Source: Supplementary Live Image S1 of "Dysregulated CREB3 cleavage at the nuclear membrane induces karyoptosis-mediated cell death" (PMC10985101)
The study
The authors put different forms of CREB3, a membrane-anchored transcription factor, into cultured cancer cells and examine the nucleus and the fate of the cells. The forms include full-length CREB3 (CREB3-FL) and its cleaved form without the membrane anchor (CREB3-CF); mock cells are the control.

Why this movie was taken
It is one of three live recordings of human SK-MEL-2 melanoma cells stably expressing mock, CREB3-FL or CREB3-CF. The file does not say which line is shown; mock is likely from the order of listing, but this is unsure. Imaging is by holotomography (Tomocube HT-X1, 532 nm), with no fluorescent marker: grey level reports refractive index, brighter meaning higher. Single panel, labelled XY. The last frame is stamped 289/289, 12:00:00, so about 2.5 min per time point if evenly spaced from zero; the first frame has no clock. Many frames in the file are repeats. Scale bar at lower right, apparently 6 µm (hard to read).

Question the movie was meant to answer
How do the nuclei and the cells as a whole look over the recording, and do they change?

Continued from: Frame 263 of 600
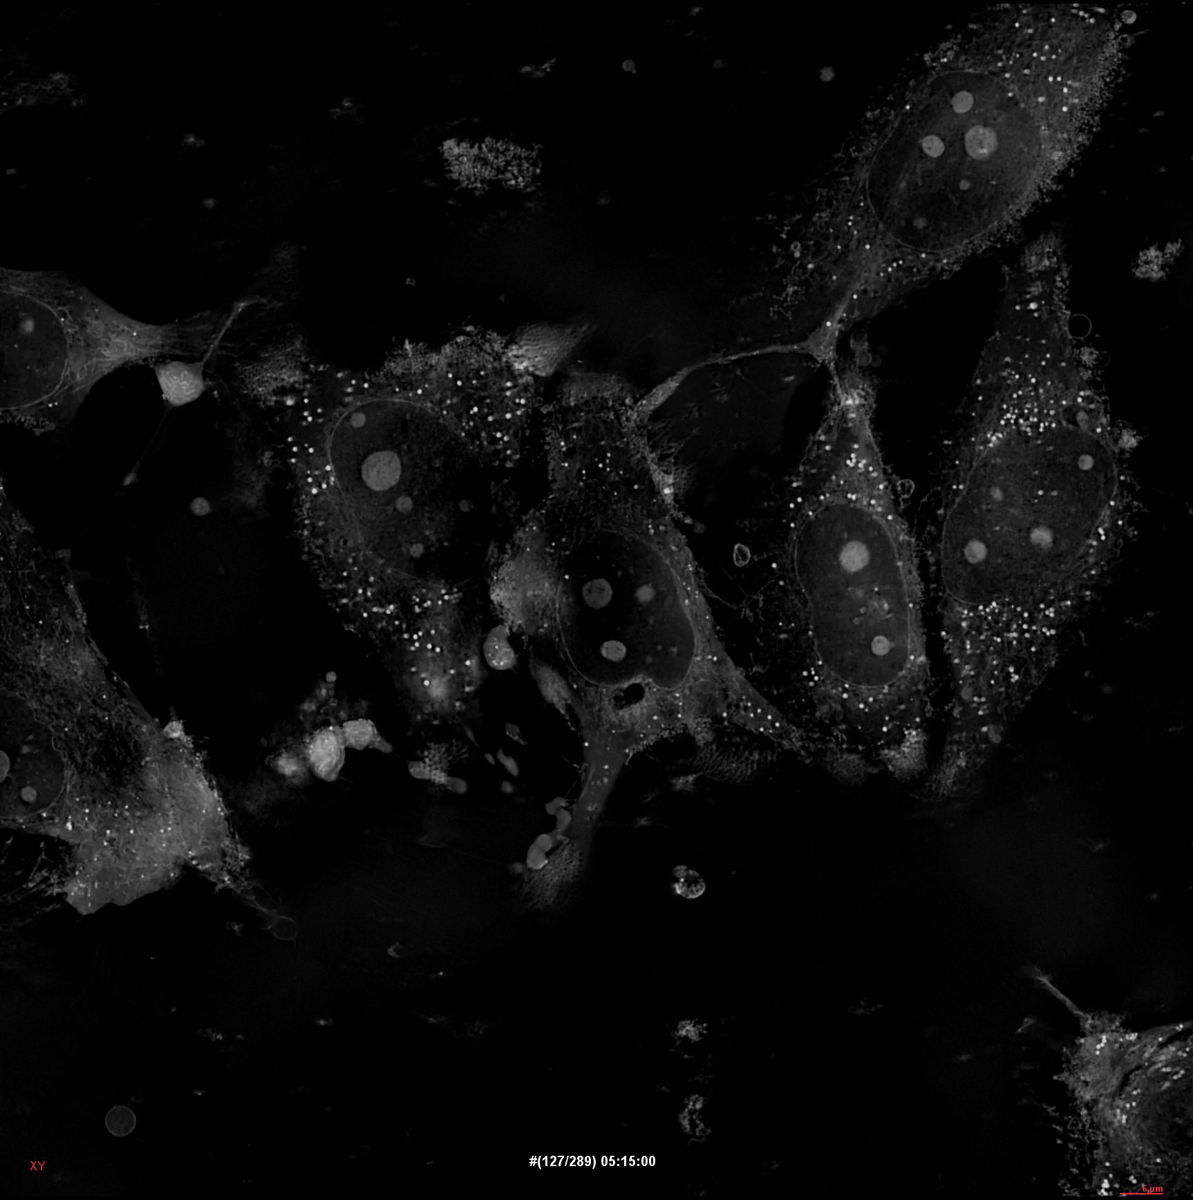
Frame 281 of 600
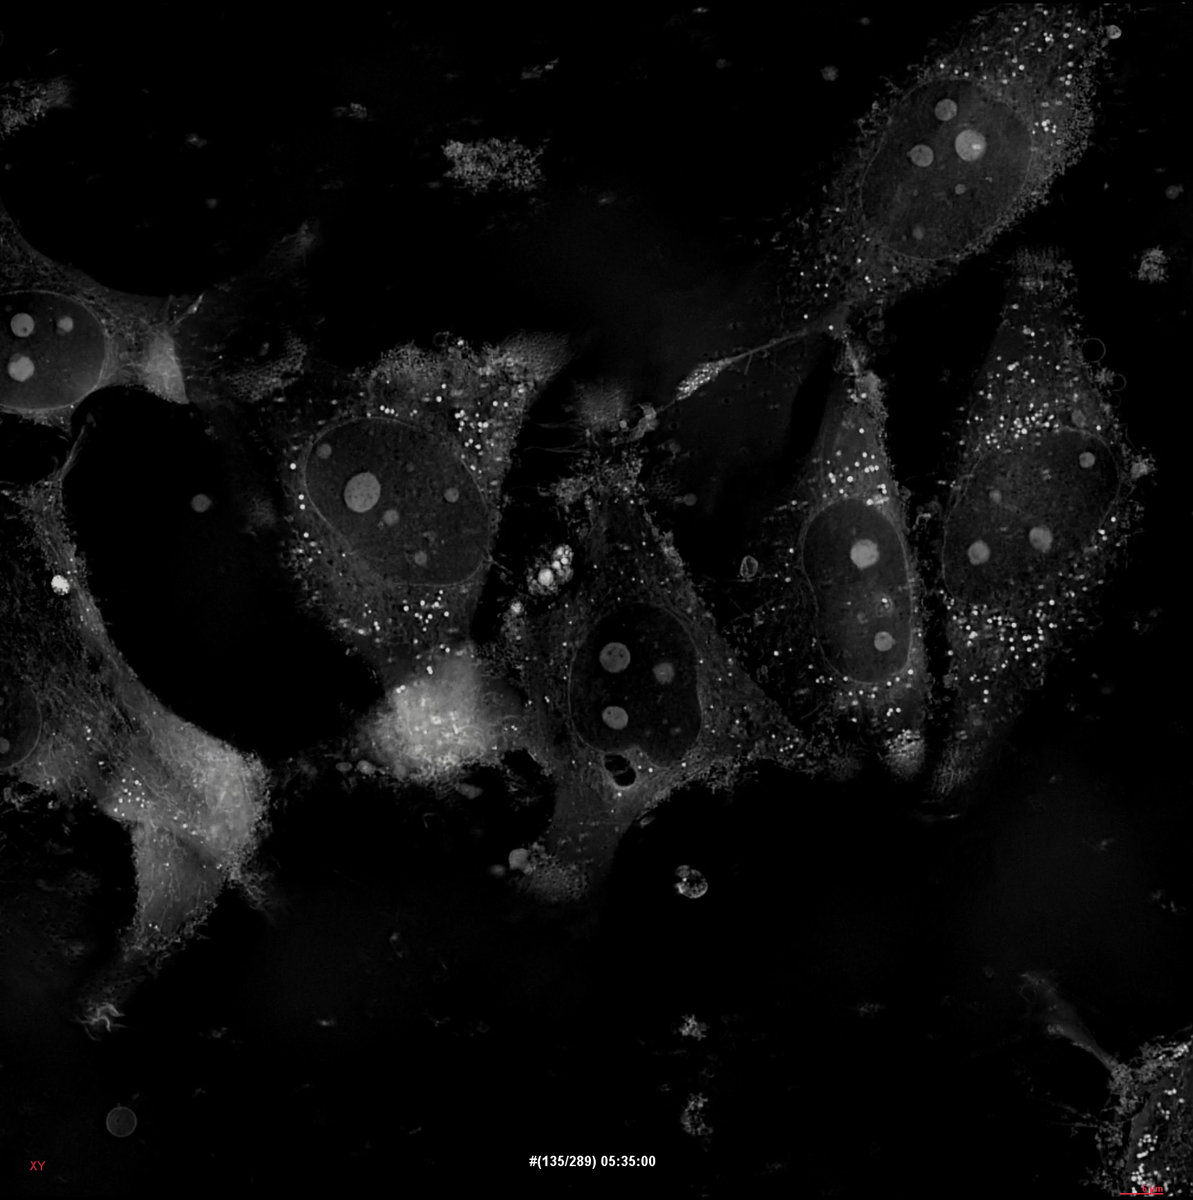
The two daughters come back into the section and settle against neighbours. From 05:17 a dense, lobed mass joins the left neighbour's margin as another rises beside the compact cell. Both smooth into coherent, finely grained bodies, with a row of small beads along the line between them that largely disperses by 05:35, leaving a faint link. Daughters re-adhering, with leftover retraction fibres, blebs or the remains of a cytoplasmic bridge, fit this far better than apoptotic fragmentation. I still see no daughter nuclei or defined midbody, and the dense areas could partly be the neighbours' own contracted or ruffling edges.

The notched cell moves its nucleus about half a nuclear length toward its lower process; the vacuole travels with it, supporting a tight association, while its upper end shrinks to a ragged patch. The compact cell's nucleus turns about 20°. The upper-left cell draws its dense ball into a fan-shaped margin as its nucleus advances, and the left neighbour extends to meet it. Visible interphase envelopes remain continuous.

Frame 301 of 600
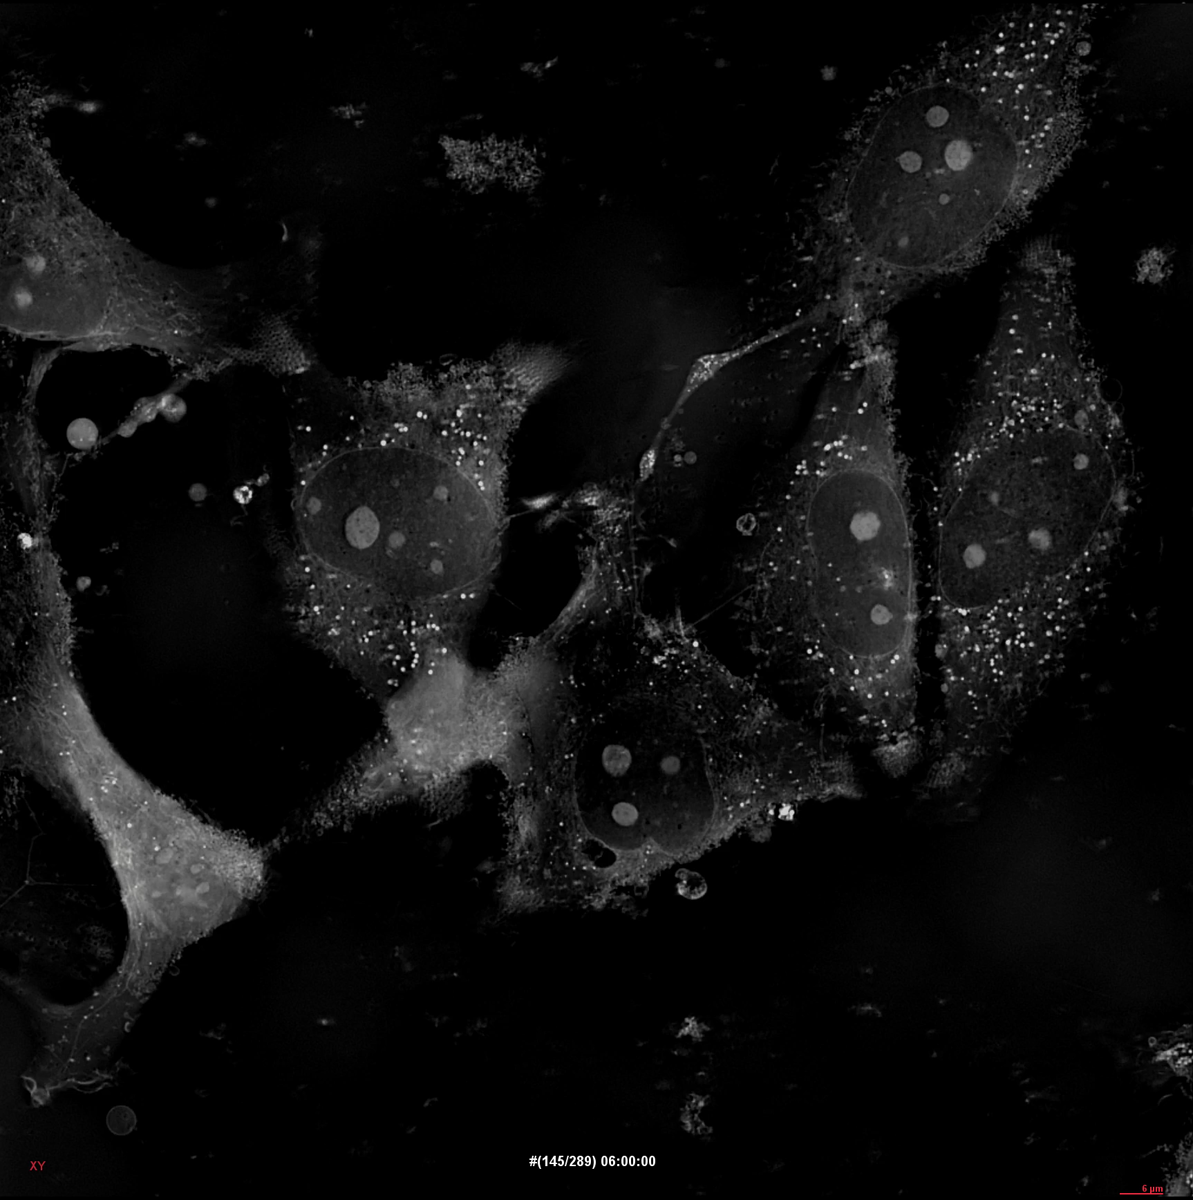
The rounded cell very probably divided, and both presumed daughters are now spreading and rebuilding their nuclei. The dense body against the left neighbour flattens into a long, triangular cell, and by 06:00 it holds a cluster of small, irregular dense bodies, most likely nucleoli re-forming as ribosomal RNA synthesis resumes. A distinct envelope is not yet visible, so abnormal nuclear reassembly cannot be judged. Its partner beside the compact cell also flattens and, after about 05:45, pushes a tapered process toward it that nearly meets it. This coherent spreading argues strongly against apoptotic fragmentation.

The notched cell keeps migrating: its front broadens by 05:45, its nucleus and attached vacuole advance about half a nuclear length, and its rear is drawn into thin fibres. The upper-left cell fans out toward the compact cell, while the strand below it gathers into round beads by 05:57, probably cortical tension pinching a retracting tether. The compact cell's nucleus turns roughly 20–25°, and the visible interphase envelopes stay continuous.

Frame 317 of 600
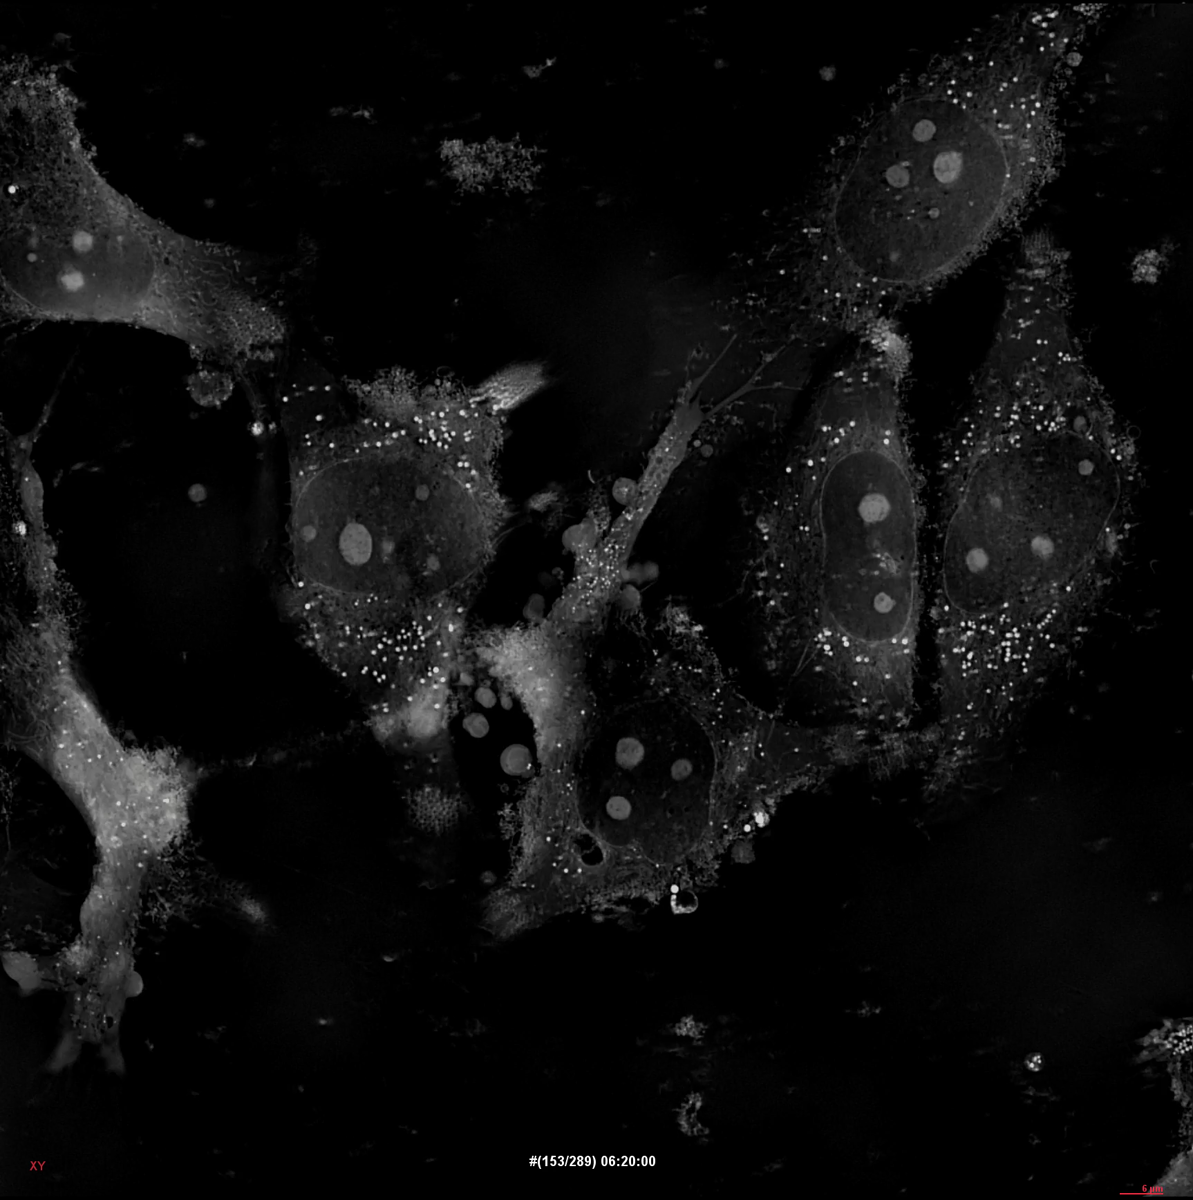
Both presumed daughters switch from spreading to contraction and blebbing. The one beside the compact cell loses most of its link toward the other by 06:05 and gathers under the compact cell. By about 06:12 it is a multipolar cell: its dense body is continuous with a foot beside the notched cell and with the long strand toward the upper-right cell, so that strand, which swells first, is probably its own. It then pulls away from the compact cell, opening a gap by 06:20, while the strand detaches and shortens into a thick process trailing branched fibres, as contraction and released adhesions would produce.

Between 06:15 and 06:20 smooth, round bodies appear in the gap and along this process, and similar ones at the other daughter's lower tail. They are probably blebs, formed where pressure lifts membrane off the cortex. Coming over an hour after the cell divided, they are too late for cytokinesis. Blebbing can accompany detachment or early apoptosis, and the putative re-forming nucleoli are no longer visible, so I was too confident that apoptosis was excluded.

The upper-left cell reels in its beaded tether as its nucleus advances about a third of its length. Interphase envelopes still look continuous.

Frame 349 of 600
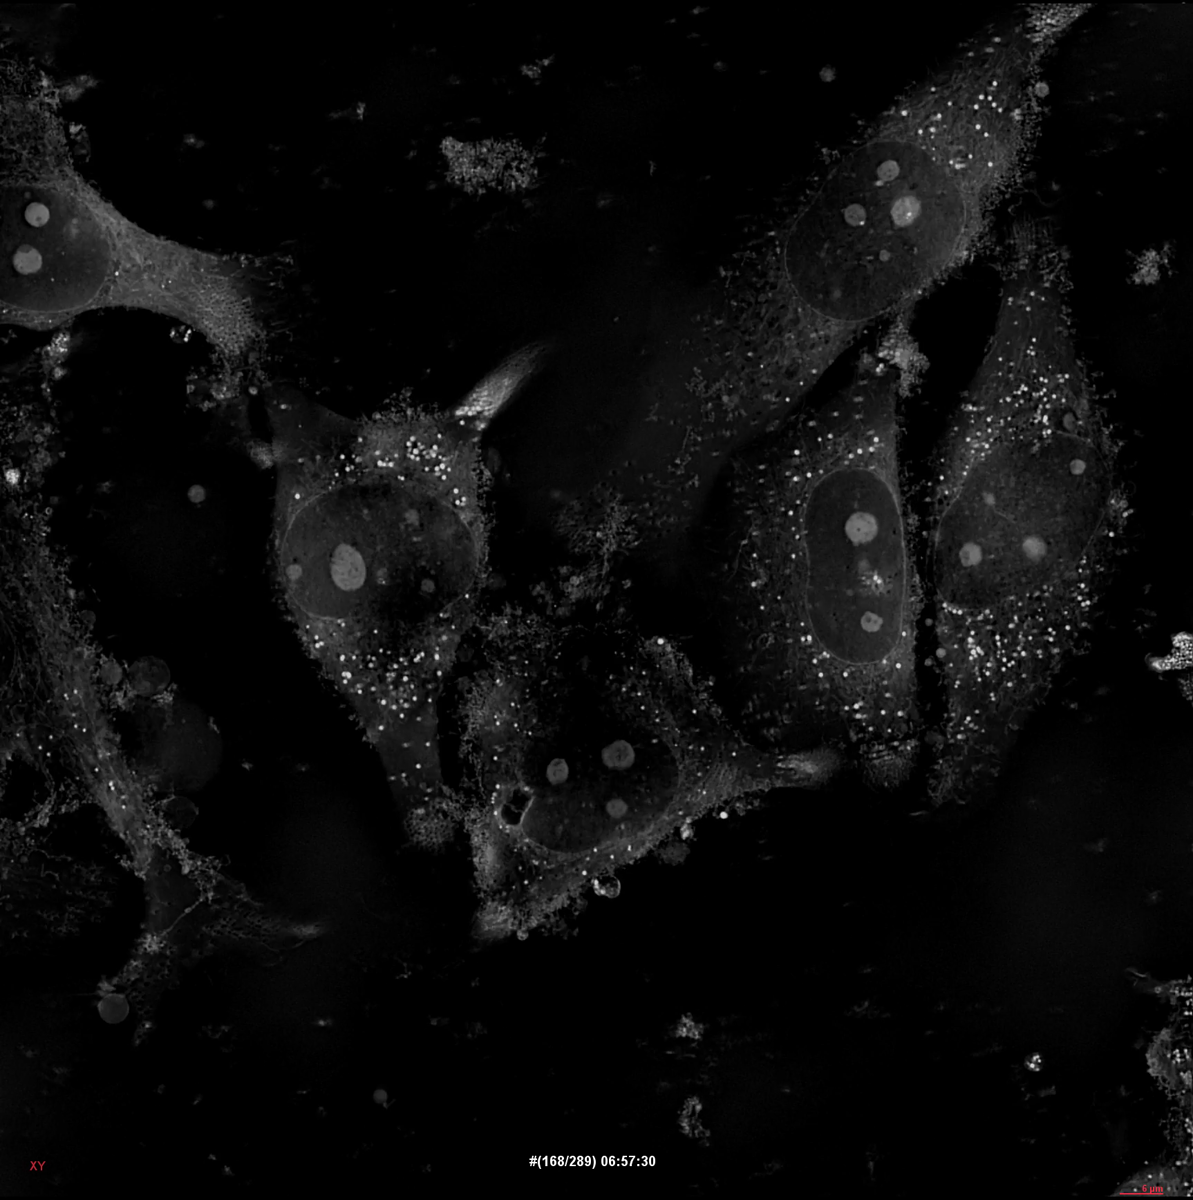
Both presumed daughters die by lysis, almost together. They bleb vigorously first: balls cluster at the left one's lower tail and along the other's process, which shortens into a thick mass by 06:37. Both bodies are still dense at 06:45, but within the next 2.5 minutes both pale sharply, and by 06:50 only grainy material remains. In the same step a round bleb cast off by the left one loses half its refractive contrast while keeping its size, and a faint balloon then swells beside that cell. Neighbouring cells and a free sphere nearby do not dim, so this is not a focus shift: plasma membranes have probably ruptured and let cytosolic protein out. In other cells, intense blebbing followed by a steep loss of mass marks such rupture, often as secondary necrosis after apoptosis (PMC6994697). The near-synchrony suggests a shared trigger, perhaps through a leftover cytoplasmic bridge, but that is a guess. Since no daughter nuclei are visible, neither a failed division nor nuclear damage can be established.

A sheet with intact long threads lies where the left body was and is probably the left neighbour's own cytoplasm. Other cells stay alive-looking: the compact cell tapers downward, and the upper-right cell broadens toward the vacated space as its nucleus advances about a third of its length. Their visible envelopes and the vacuole-indented notch persist.

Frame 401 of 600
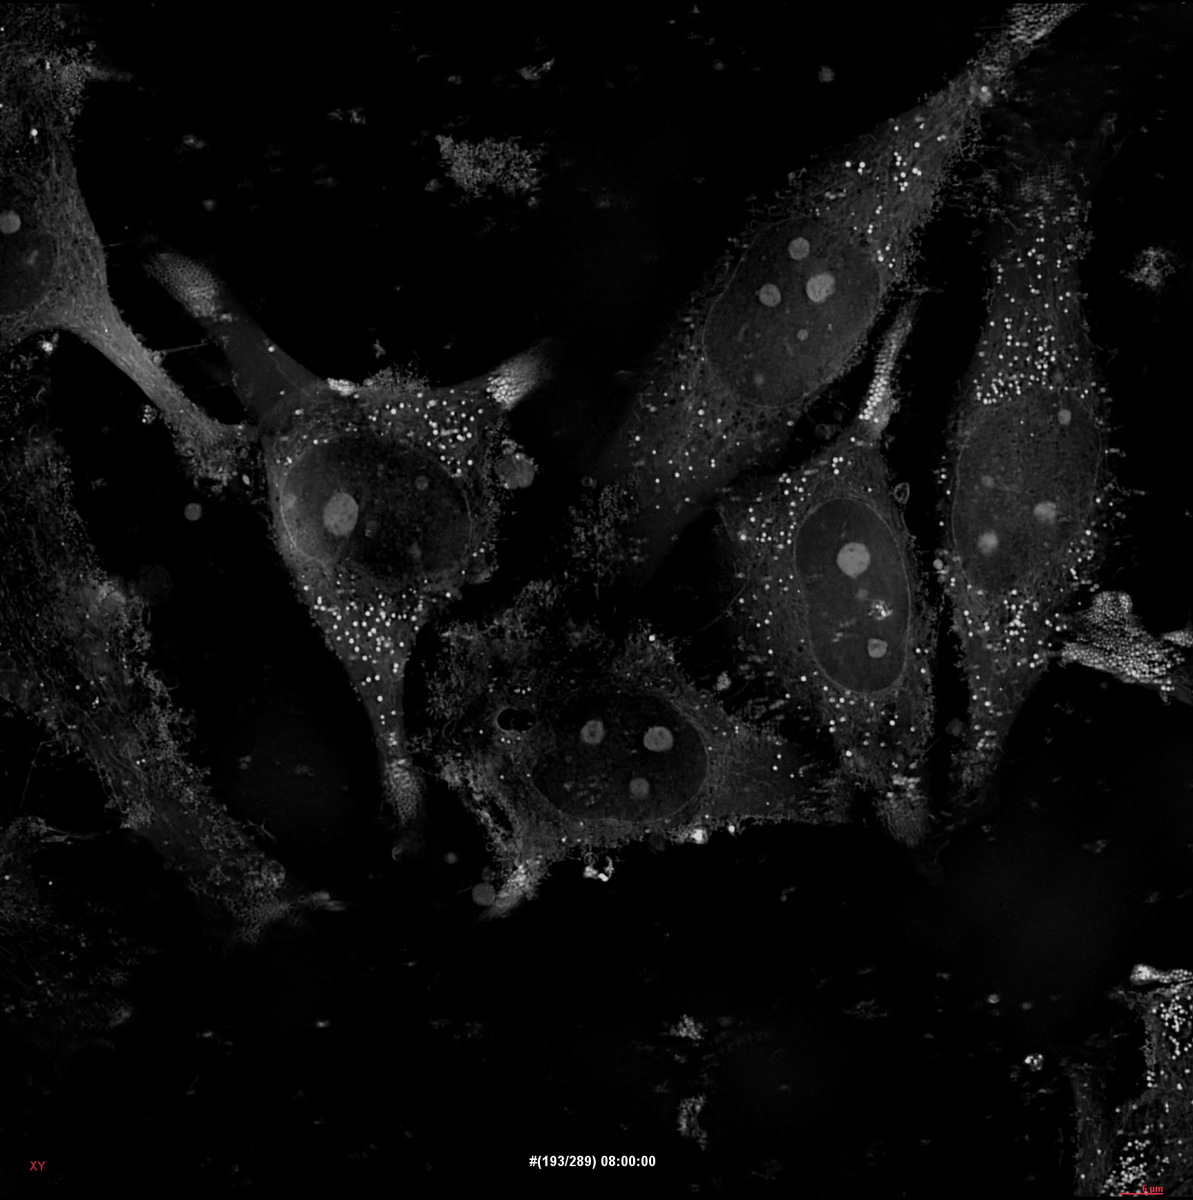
The left neighbour spreads again over the place where the daughter against it lysed. The dead cell's large balloon fades from about 07:30 and is gone by 07:40, while the sheet beside it, still filled with long mitochondria-like threads, broadens and draws in its lower tail. Intact organelles and active spreading mark this sheet as a living cell, not as the remains of the dead one. The other daughter leaves a ragged, granular patch between the notched and upper-right cells, which stays in place as the upper-right cell moves onto it. No nucleus of either daughter is visible.

The compact cell becomes multipolar: by 07:30 a low-density process with a grainy tip reaches past the upper-left cell. That cell narrows its fan into a streaked stalk, probably under actomyosin tension, as its nucleus retreats toward the field edge and fine fibres span the gap.

The upper-right cell advances its nucleus by about two thirds of a length without rotating its nucleoli, and its rear tapers: directional migration. The notched cell's nucleus turns roughly 20°, the vacuole shifting round with it, and its notch becomes shallower, suggesting reversible indentation. Visible envelopes stay continuous.

